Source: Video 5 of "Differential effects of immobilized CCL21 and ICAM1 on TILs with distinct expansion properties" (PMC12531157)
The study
The authors expand tumor-infiltrating lymphocytes (TILs) from patients' tumors in culture and test how a surface coating of the chemokine CCL21 and the adhesion protein ICAM1 affects their expansion and their activity against tumor cells.

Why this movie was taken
It is the uncoated-surface condition for melanoma sample T459, to be compared with target cells alone and with TILs grown on coated surfaces. TILs were expanded for 14 days with the rapid expansion protocol on uncoated dishes, then added at 3 per target cell to adherent melanoma cells from the same patient. Target cells were labelled with CFSE (green); TILs were not given a dye. Propidium iodide in the medium marks dead cells (presumably the red signal). Grey is oblique illumination. Single panel, 20x objective, scale bar 50 µm. The methods give images every 5 min for 48 h, while other text mentions 72 h; no clock is printed. The file number fits this condition, but the frames do not name it; the caption calls T459 low-expanding, whereas the main text implies high-expanding.

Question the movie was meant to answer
How do TILs expanded on uncoated surfaces behave with melanoma cells from the same patient, and what happens to the target cells over time?

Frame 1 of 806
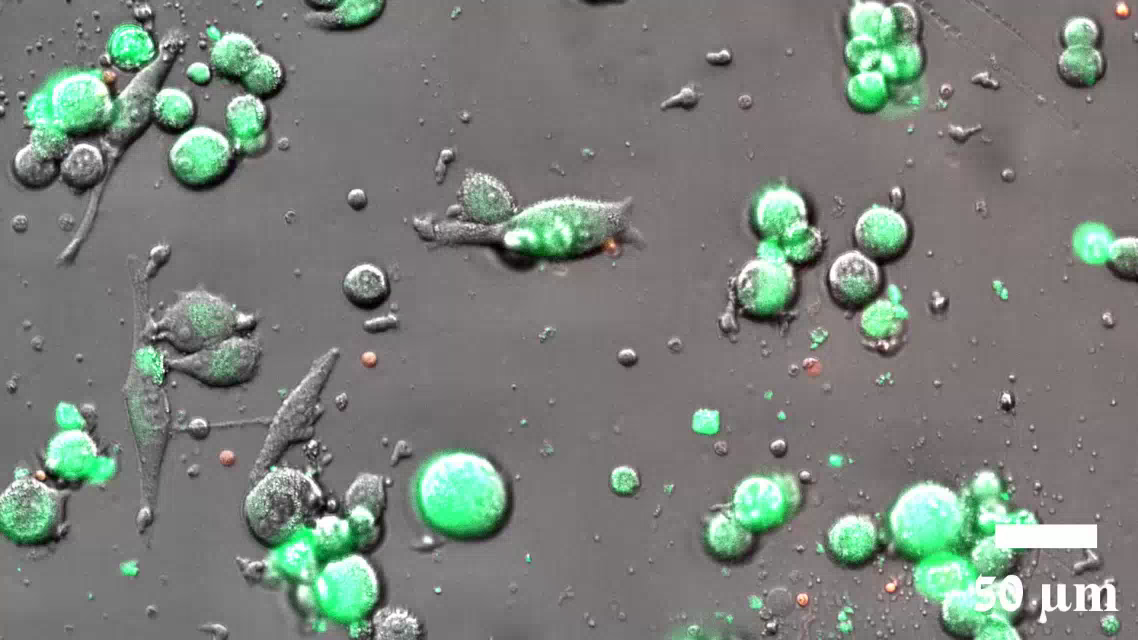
This is a killing assay between a patient's own T cells and melanoma. A TIL normally crawls over tumour cells until its T-cell receptor recognises peptide–MHC. LFA-1 binding to ICAM1 then helps stabilise a synapse, through which the TIL releases perforin and granzymes. The experiment asks whether TILs expanded without the CCL21/ICAM1 coating still find, hold and kill these targets. CFSE binds intracellular proteins, so it marks melanoma cells, fading as they divide or leak; propidium iodide enters only after a membrane fails, so it reports death late.

At the start, most melanoma cells still exclude propidium iodide. Some are spread and spindle-shaped, with long processes gripping the dish, while many are round, singly or in clusters, and probably incompletely attached, though stress or early injury could look similar. CFSE is weak in the flat cells and strong in many round ones, reflecting uneven loading, past divisions and cell thickness. The small undyed cells, about 8–10 µm, are probably TILs: some are round, others elongated as in crawling T cells, and a few lie against targets. One frame cannot tell contact from recognition. The few propidium iodide-positive bodies are lymphocyte-sized or smaller, so early death probably involves TILs or debris rather than intact targets.

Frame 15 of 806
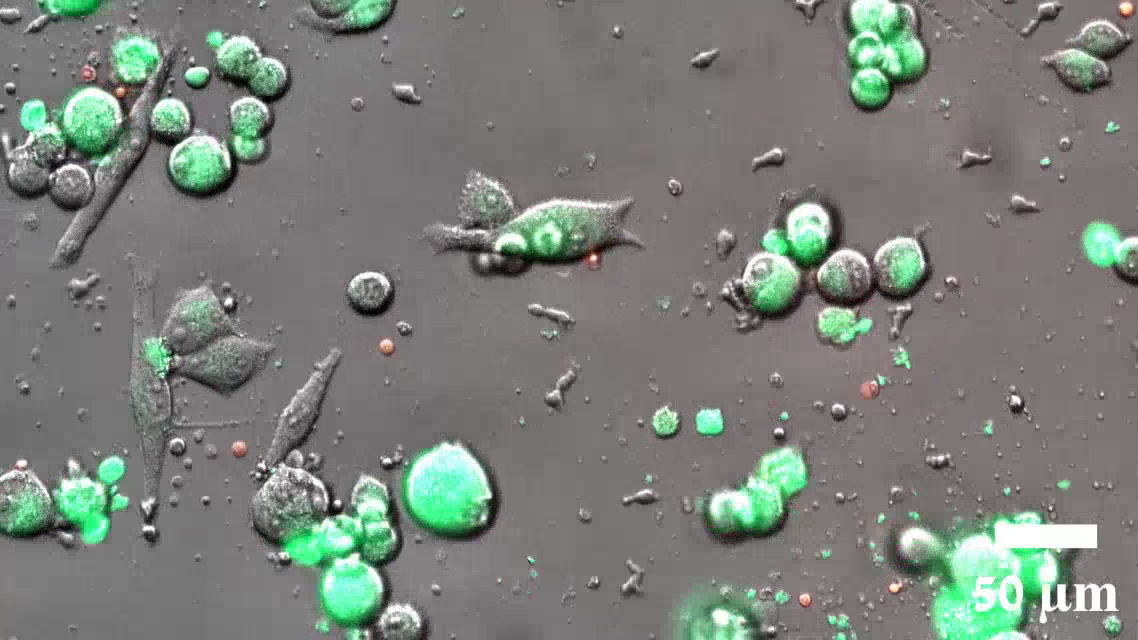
The TILs are now actively searching: many of the small undyed cells have polarised into a leading body with a narrow tail and change position between frames, as crawling lymphocytes do. This strengthens their identification as TILs and shows that cells expanded without the coating can migrate. Several persist or accumulate beside one round melanoma cell in the central cluster, while others pass through open space. Repeated contact could mean antigen-driven arrest or simply adhesion; no killing follows there yet.

The melanoma cells are still viable enough to adhere. Two round neighbours near the edge of the field flatten into pointed spindle shapes, supporting incomplete attachment rather than injury for at least these cells, and the central cells draw closer together. Propidium iodide remains in small bodies, with no clear entry into intact targets. Beside a large shifting clump, a CFSE-positive round cell gives way to a CFSE-poor, out-of-focus one; this could be dye leakage or clump rotation. If images are 5 min apart, about 70 minutes have passed.

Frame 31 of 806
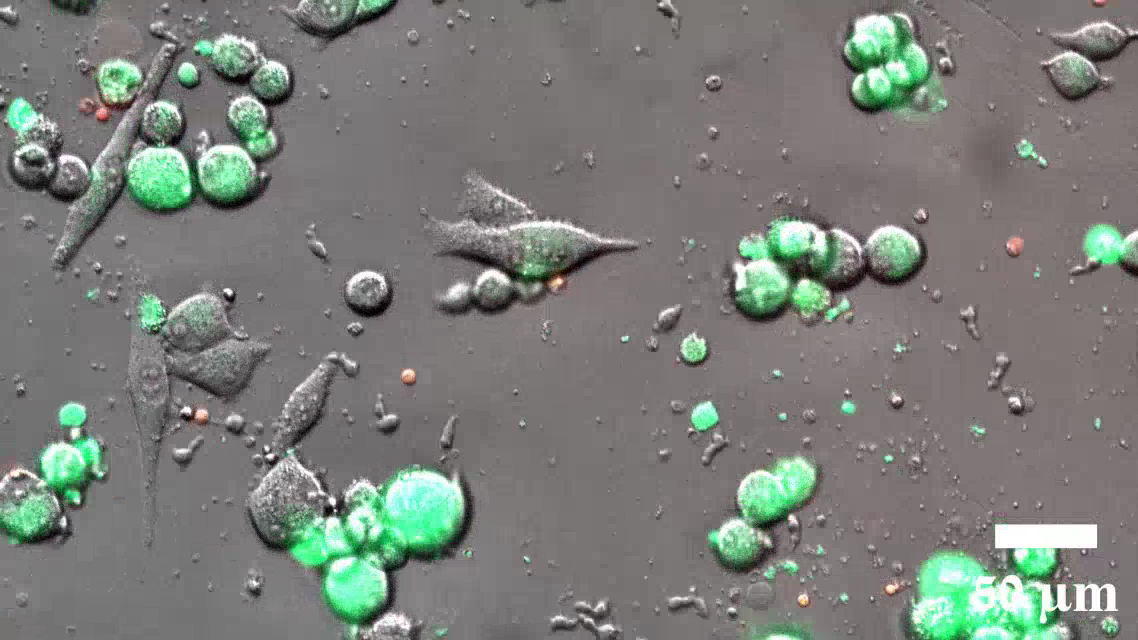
The TILs are still scanning, and some now linger on adherent melanoma. One or two stay at the tip of a slender spindle cell over the later part of the interval, and others sit among the round targets. This could be early T-cell receptor engagement or just LFA-1-mediated adhesion; the spindle cell keeps its shape and excludes propidium iodide, so no lethal hit is evident.

The melanoma cells are still rearranging. A large CFSE-positive round cell passes across a spindle-shaped neighbour and settles beside another round cell, another joins the lower cluster, and the central cluster tightens. Weak substrate anchorage with cell–cell adhesion probably explains this, though fluid drift or TIL contact could contribute. The central spread cell draws out a longer point, and a thin fibre beside another spindle cell disappears, consistent with active cytoskeletal remodelling.

One CFSE-positive upper cell becomes ring-like with a faint reddish tinge, possibly early membrane failure, but adjacent propidium iodide-positive debris makes this uncertain.

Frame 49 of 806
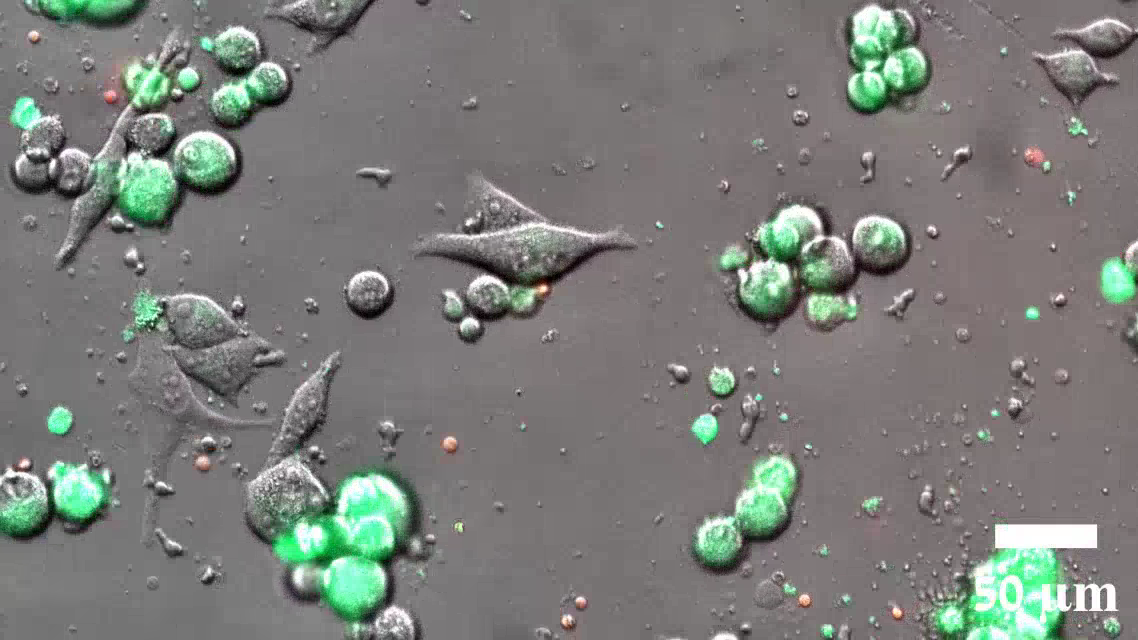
The TILs are still sampling most targets rather than committing to them. The lymphocyte at the spindle cell's tip leaves early in the interval, so that contact was probably not a stable killing synapse. Several small undyed cells then gather along the spindle's lower flank, where it meets a granular round neighbour, but most have dispersed by the end. Transient LFA-1 adhesion or weak T-cell receptor engagement could both produce this, and the spindle cell stays spread without taking up propidium iodide.

The neighbouring flat melanoma cell is actively reshaping: along the line of the thin fibre it had withdrawn, it extends a side process that thickens and reaches the spindle cell by frame 47, while its body broadens. Actin-driven protrusion with new adhesions is the likely mechanism, evidence that this cell is alive despite TILs crawling along its older process. The round cells in the lower cluster pack closer together, probably through cell–cell adhesion.

The ring-like upper cell is now probably dead. By frame 35 a propidium iodide-positive crescent lies along its edge with a faint stained bulge beside it, and both persist, so its membrane has probably failed; the small stained bodies nearby make this short of certain. No TIL is seen to cause it. The spread targets still exclude the dye.

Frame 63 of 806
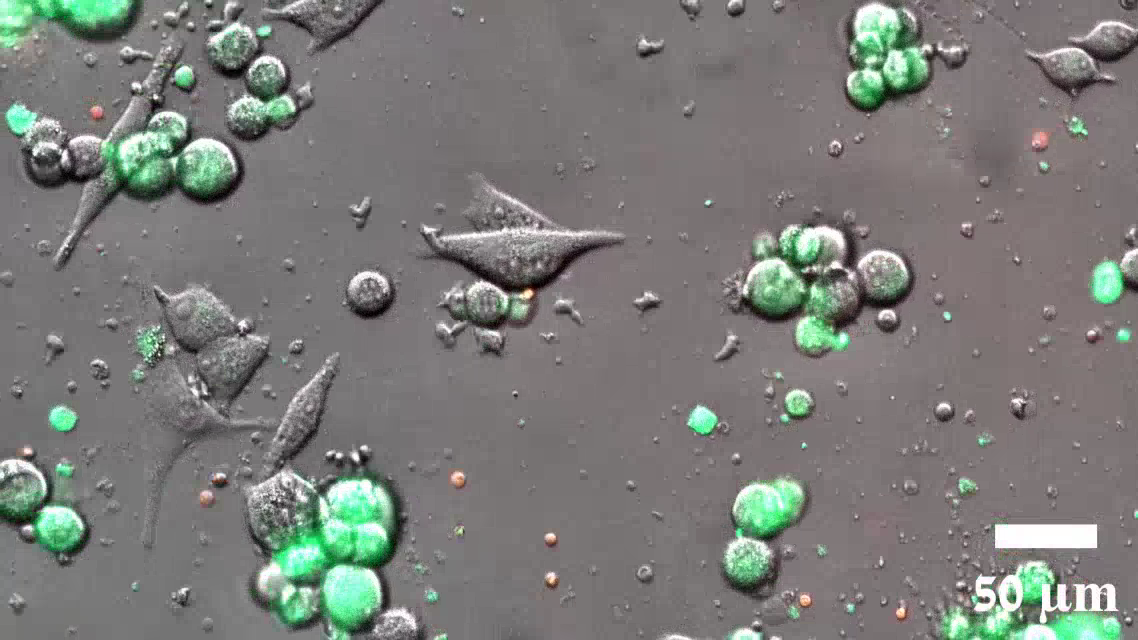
The TILs now return to some targets rather than only passing by. Several polarised lymphocytes gather around the small round melanoma cell beneath the central spindle, forming a changing rosette that lasts most of the interval. One or two of them carry weak CFSE, perhaps target membrane or debris picked up on contact, although overlap with a dyed fragment could look the same. Others collect where the granular round cell meets its lower cluster. This probably reflects T-cell receptor signals strengthening LFA-1 adhesion, though sticky debris or trapping between cells could also hold them. No lethal hit follows: neither target shows clear new propidium iodide entry.

Among the spread melanoma cells, one withdraws its forked tip while its neighbour grows a pointed process, so they are still remodelling adhesions. A refractile body appears and stays in the seam between them, possibly a TIL squeezing through, although a membrane fold could look similar.

The ring-like upper cell keeps its propidium iodide-positive edge to about frame 57, then lifts off its place and drifts away, as a dead, unanchored cell would. The spindle beneath it is intact and still excludes propidium iodide.

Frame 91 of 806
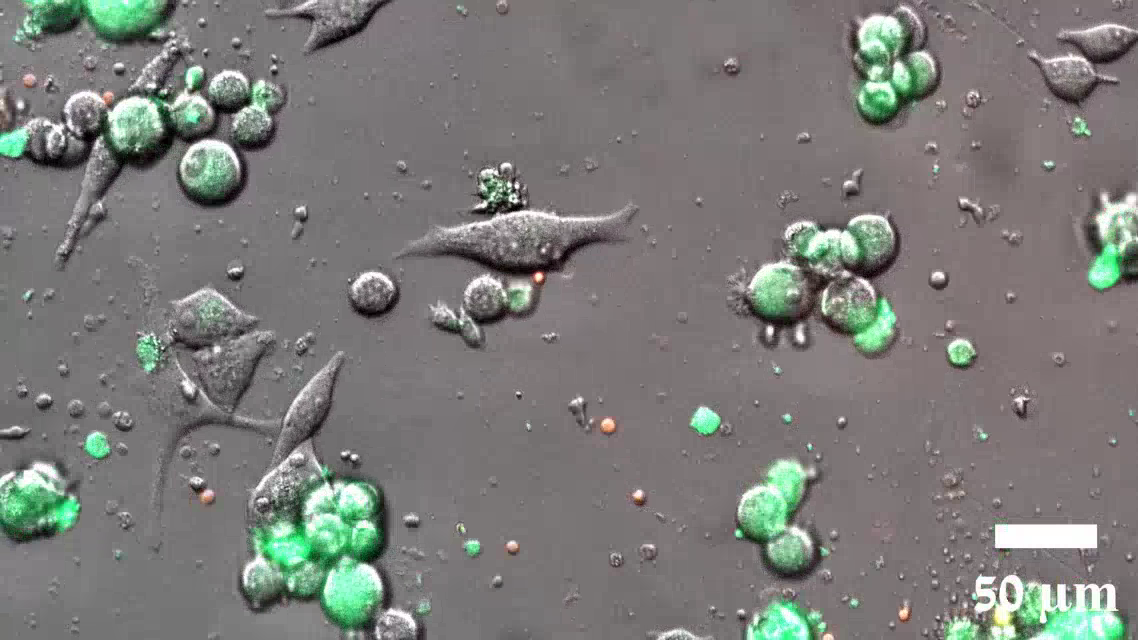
The first clear collapse of an adherent target occurs here, and it is fast. The melanoma cell behind the central spindle is still flat and pointed at frame 73; by frame 75, about 10 minutes later, it is a burst of blebs, which draw together into a compact cluster by 77 and persist. Apoptosis is the likely process: caspases cut adhesion and cytoskeletal proteins, and actomyosin contraction drives blebbing. CFSE looks brighter as the thin cell condenses. The remnant lacks clear propidium iodide, fitting a membrane that is still sealed. TILs had been crawling nearby, so granzyme delivery is plausible, but no sustained synapse on this cell is visible and spontaneous apoptosis remains possible. The adjoining spindle survives and extends at both ends, so death is selective.

At the upper edge, a round CFSE-positive body with propidium iodide appears briefly and then leaves, probably a detached dead target.

TILs keep turning over: the rosette beneath the spindle thins to one or two cells, while two settle under a round cell in the right cluster without visibly killing it.

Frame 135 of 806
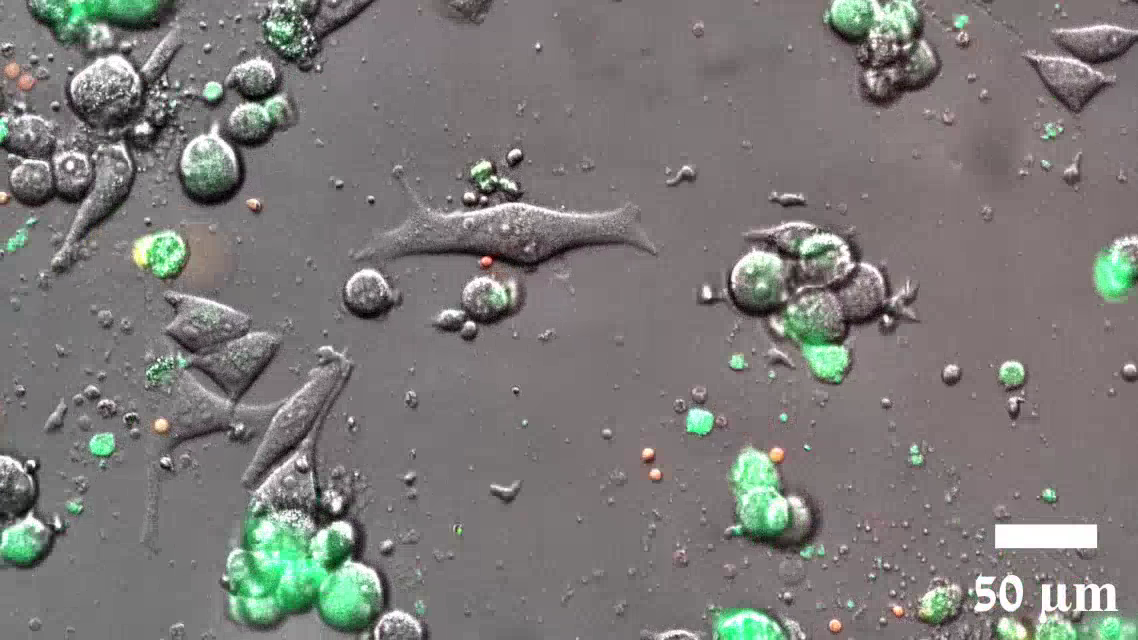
Most spread melanoma cells are still surviving TIL contact and remodelling. The central spindle grows a new side process, the branched cell broadens although undyed lymphocytes revisit its junctions for much of the interval, and the granular cell of the lower cluster sends a long process up beside the slender spindle. TILs also return to the slender spindle's tip, but none of these targets collapses or takes up propidium iodide, so contact alone still does not predict killing.

Damage is clearer among weakly attached cells. A CFSE-bright cell in the lower cluster roughens from about frame 95 and is fringed with blebs by 107. In the upper-right cluster, one or two round cells become coarsely blebbed between about frames 119 and 129 and lose CFSE, and a round cell in the upper-left cluster breaks into fragments by 129. Apoptosis is likely, as none shows clear propidium iodide. The large upper-left cell dims and turns granular in place, so dye loss is likelier than exchange. A CFSE-bright, propidium iodide-positive cell settles above the spread group; it arrives already dying, so its cause of death is unseen.

The earlier collapsed target breaks into fewer, scattered bodies without clear propidium iodide, supporting apoptosis. One propidium iodide-positive small body travels beside an undyed cell, possibly tethered to a crawling TIL.

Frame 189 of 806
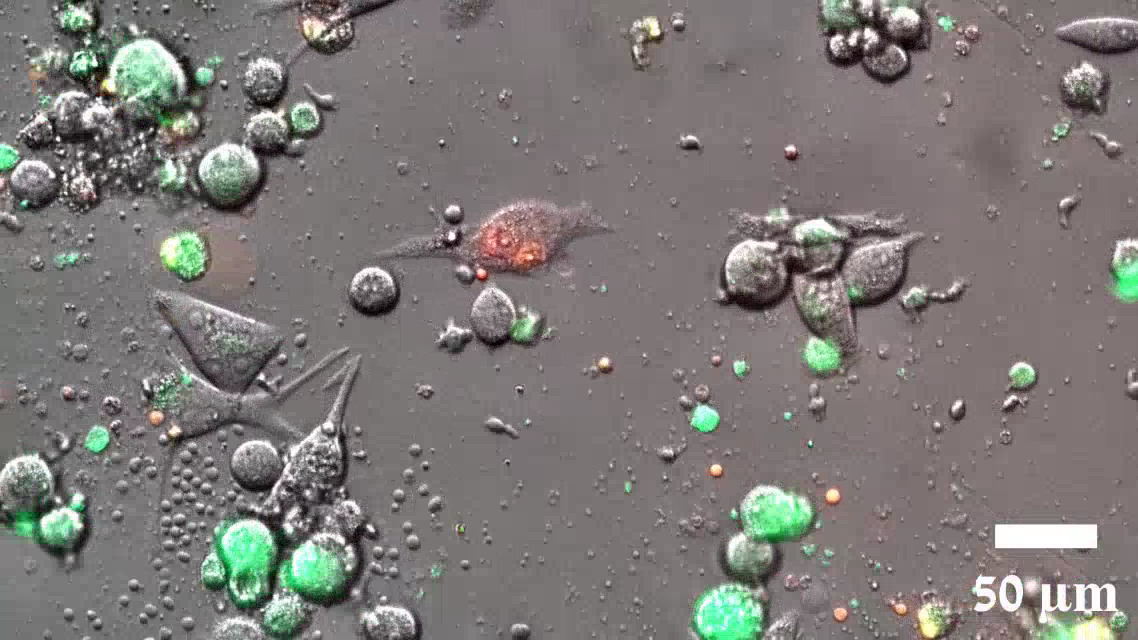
Target death now reaches several spread melanoma cells and takes more than one form. The central spindle is unstained at frame 145; by 147, within about 10 minutes, it has shrunk and filled with propidium iodide while its ends stay attached. A pale balloon some 35 µm across swells from its upper side and shrinks over the next hour or so. Membrane rupture rather than classical apoptosis explains this. Small undyed cells had sat at its shoulder for several frames, so perforin-mediated lysis is plausible, but no lethal synapse can be identified.

The upper-left spindle instead bursts into propidium iodide-poor blebs between frames 137 and 139, suggesting apoptosis, and a flat cell at the far right rounds and roughens between 159 and 163. The slender spindle, with TILs crawling at its junction with the branched cell, lets go between 181 and 185 and becomes a smooth, unstained sphere with thin threads left behind; mitotic rounding or early injury could do this. A carpet of small round bodies appears beside the lower cluster by 173, probably apoptotic fragments.

Survivors keep remodelling: cells in the right cluster flatten and extend. Two adjoining polygonal cells lose their boundary between 163 and 165 and their CFSE granules pool, so they have probably fused.

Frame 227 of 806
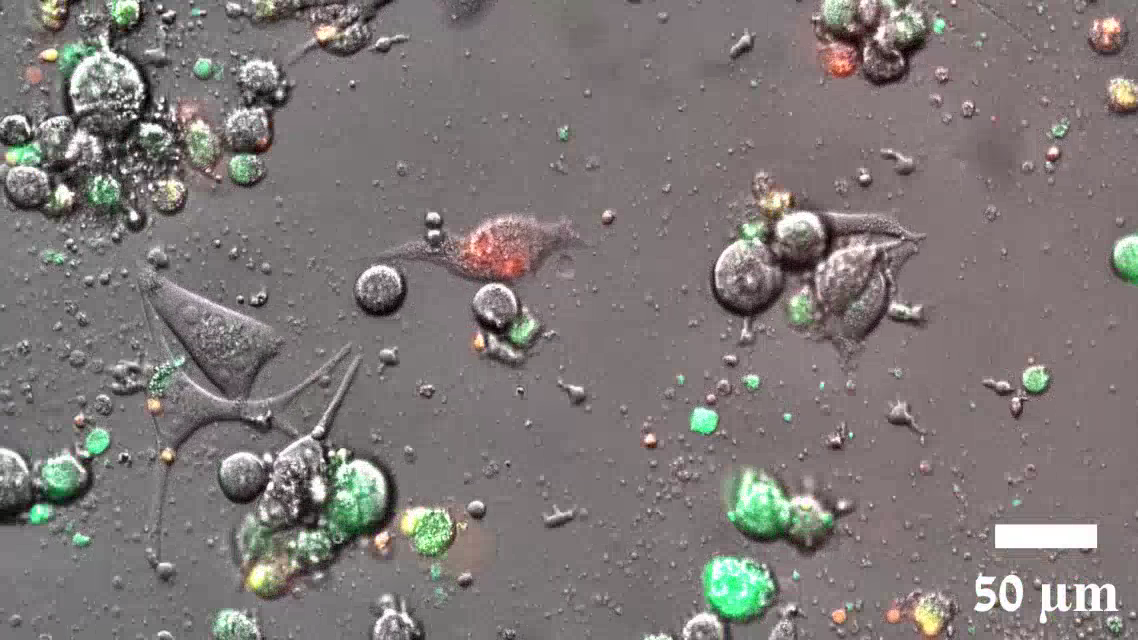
Membrane failure is now following earlier damage. The far-right cell that rounded in the last interval excludes propidium iodide until about frame 205 and is strongly stained by 209, nearly four hours after rounding; TILs touch it in between. That sequence is death rather than mitosis and fits apoptosis ending in secondary necrosis, with no phagocytes to clear it. Its spindle-shaped neighbour stays spread for most of the interval, then rounds and stains within about 13 frames. In the upper-right cluster, a target in the group that had blebbed takes up the dye gradually, strongly by about frame 217.

In the lower cluster, a CFSE-bright round cell dims and turns granular as propidium iodide appears at its edge, consistent with protein leakage. The large upper-left cell also loses CFSE without clear propidium iodide, so exchange or rotation remains possible there. The central spindle is now a fixed, stained corpse, while the rounded slender spindle stays smooth and unstained.

TILs remain motile and gather again beneath the small round target and beside the branched cell. Neither target dies, and the adjoining fused cell lengthens, so these contacts are non-lethal or too brief. The same patient's targets cultured alone show almost no dye uptake by this frame, so TILs probably drive much of this loss, though no single death can be assigned.

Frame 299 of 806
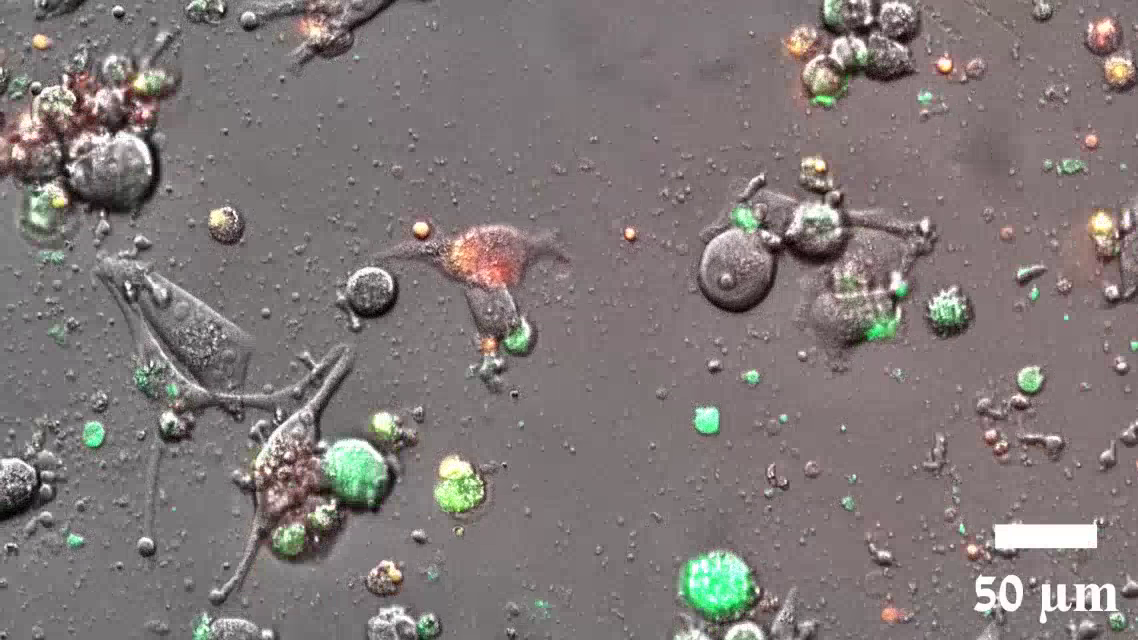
Tumour loss is continuing without a uniform killing response. The slender spindle, rounded since the time of the fusion, stays smooth to about frame 249, turns rough by 253 and has broken into a crowd of small undyed bodies by 263, which largely disperse. Apoptosis is likely, so its rounding was early injury or an arrested division rather than a completed mitosis, although some bodies could be visiting TILs. The granular cell extends a lower process, but propidium iodide later appears at its base and over its body; its own membrane may be failing, or stained remnants may lie on it. The upper-left cluster gains stained bodies and brief pale, reddish halos, consistent with ballooning and rupture.

By contrast, the small round target beneath the stained corpse flattens and spreads without propidium iodide, despite the earlier TIL rosettes, so those contacts were not lethal. TILs also hold against the isolated round target and gather on the fused and branched cells. The branched cell's body narrows, probably by retraction. In the right cluster, CFSE-bright patches appear abruptly on a weakly labelled spread cell, probably adhering fragments or an overlying cell.

